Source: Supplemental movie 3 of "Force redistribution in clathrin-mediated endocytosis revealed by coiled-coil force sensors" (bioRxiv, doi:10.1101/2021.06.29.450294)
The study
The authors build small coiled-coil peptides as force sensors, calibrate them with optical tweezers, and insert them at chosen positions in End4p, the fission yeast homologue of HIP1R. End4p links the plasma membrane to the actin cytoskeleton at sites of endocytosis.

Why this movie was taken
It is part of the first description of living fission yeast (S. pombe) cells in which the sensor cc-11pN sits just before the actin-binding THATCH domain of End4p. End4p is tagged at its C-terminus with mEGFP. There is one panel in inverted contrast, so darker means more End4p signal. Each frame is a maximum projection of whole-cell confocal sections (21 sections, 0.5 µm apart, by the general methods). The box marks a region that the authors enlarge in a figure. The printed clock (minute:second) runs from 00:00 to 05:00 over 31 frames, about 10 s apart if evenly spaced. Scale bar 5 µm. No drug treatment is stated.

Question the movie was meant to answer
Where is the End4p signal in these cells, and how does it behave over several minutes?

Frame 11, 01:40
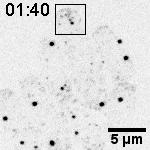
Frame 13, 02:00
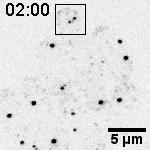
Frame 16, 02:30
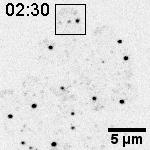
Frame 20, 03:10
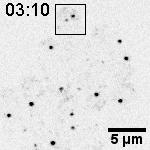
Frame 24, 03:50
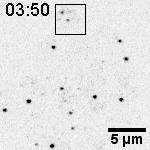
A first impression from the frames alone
A wandering End4p body stops and then holds one place for the rest of the movie. Seen: until about 01:50 this body shifts between most frames, by roughly 0.1-0.35 µm. Between 01:50 and 02:20 it moves about 0.6 µm and looks faint and stretched at 02:10. From about 02:20 to 05:00 it stays within roughly 0.1-0.2 µm, while the large left body and the one above the scale bar still make steps of about half a micrometre. The notes sort bodies into loose and fixed classes; this one appears to change class. Inference: a loose body may be captured by cortex, an endomembrane or an actin structure, so the fixed bodies elsewhere could be loose ones that docked earlier. It also pales after stopping, largely in line with bleaching. Moving to a narrow part of the cell or touching another organelle could also stop it.

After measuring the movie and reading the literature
A wandering End4p condensate abruptly stops moving
In fission yeast, one small clump of a force-sensor version of the endocytic protein End4p wanders for two minutes and then stays almost motionless for two and a half, and one clump in a second movie does much the same, but these are 2 of only 10 moving clumps tracked and nothing in the movies shows what stops them.

What stops this body cannot be tested here: the movie is one colour and projected through depth. What can be said is that it stops.

In these cells End4p carrying an 11-pN sensor gathers into long-lived bodies, some wandering and some still. I tracked the small body left of the scale bar to sub-pixel precision. For two minutes it steps 0.06-0.37 µm every 10 s. It moves about half a micrometre between 01:50 and 02:20, settles by 02:30, and then typically steps under 0.03 µm, close to the two rim bodies that are still throughout. No permutation in 2,000 gives so sharp a change, with or without drift correction. It is the only bright spot nearby and its brightness is continuous across the stop. It pales at the same rate before and after. It is not perfectly still: it drifts 0.19 µm, more than rim1.

How common is this? Of eight bodies moving at the start of the main movie, one stops for good, one slows, one pauses and five carry on. In the second movie of the same construct, one of two reliably tracked bodies stops sharply. So the count is 2 of 10. Wild-type cells have no such bodies. Whether stopping is reversible is open: three short pauses end in movement (one body here, one in Movie 2), but they are marginal by shuffling, and none of three bodies still from the start became persistently mobile.

My best guess, inference only, is capture by something stationary. Related Ede1 condensates in budding yeast usually lie on the plasma membrane. Against this, the stop site had no prior End4p enrichment, a test of distance to the cell edge in Movie 2 was inconclusive, and the nearest small body slows at about the same time. That neighbour keeps moving about three times more, and such a coincidence in time would occur by chance about 28% of the time, but a local loss of motion remains a serious rival. Motion in depth also cannot be excluded.

The source says condensates move rapidly, fuse and split; Figs. 1h and S2 show only the boxed regions. All five main figures and Figs. S2, S5, S6 and S8 were viewed; none plots condensate motion. The nearest known result opened is alternation of DCP1A condensates between held and moving stretches in stressed cells, ascribed to ER tethering. This is a new case of that kind: well measured, small in number, cause unknown.

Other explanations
(1) Local or cell-wide loss of motion (light damage, stiffer cytoplasm, a narrow or crowded pocket), about 0.27. For: the nearest small body slows 30 s earlier (p=0.0025). Against: change frames that close would arise by chance about 28% of the time; that neighbour keeps moving; other bodies do not slow. Whether the two share a cell could not be decided from faint outlines. (2) Loss of a driver (detaching from moving actin or an organelle) rather than gaining an anchor, about 0.13; fits the track equally, but passive jitter should then remain. (3) Motion along depth only, hidden by the projection, about 0.10; not testable here. (4) A different object replacing the first, about 0.03: against it, a single spot with continuous flux. (5) Chance run from one unchanged distribution, <0.01 (0 of 2,000 permutations; 15 tracks tested, two of which were faulty; permutation ignores correlated motion). (6) Drift, repeated frames or display scaling, <0.01: rim bodies stay put, frames differ, positions do not depend on contrast.

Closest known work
Nearest: PMC12262303 (opened): DCP1A condensates in hyperosmotically stressed cells alternate between stationary stretches and jumps, with stillness ascribed to ER tethering. Same: individual condensates changing between held and moving. Differs: protein, cells and stress; there confinement is the rule. Left as new: two measured stops in a sensor-induced End4p condensate in fission yeast, cause unknown. PMC9064294 (opened): long-lived Ede1 condensates in budding yeast, usually but not always on the plasma membrane, with fission and fusion; no tracked stop in the passages read. PMC13615978 (opened): Sla2 (homologue of End4p) and Ent5 condense in vitro and are recruited to membranes; no mobility change in the passages read. PMC8738963 (opened): isolated End4 THATCH has low actin affinity; not about condensates. PMC8628263 (abstract only): endocytic vesicles move on actin cables in budding yeast.

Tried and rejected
Drift subtraction (common motion 0.034 µm rms per step) leaves the change point. The same test finds the visible stop of the Movie 2 right-tip body and not one in six steadily mobile bodies (p 0.058-0.92, raw tracks). Reversible pausing: tested by shuffling and downgraded to marginal. Cortex test in Movie 2: outline about 1 µm too loose and contaminated by the box, inconclusive. Release of the left body in Movie 2 after frame 3 (0.8 then about 1.8 µm): only two still steps and a large linking gap, not counted. Automatic tracks of the Movie 2 boxed and left bodies went wrong (the box frame was captured) and were discarded. Size as the cause: no simple relation, since the brighter rim bodies are still too and the equally dim neighbour is not.

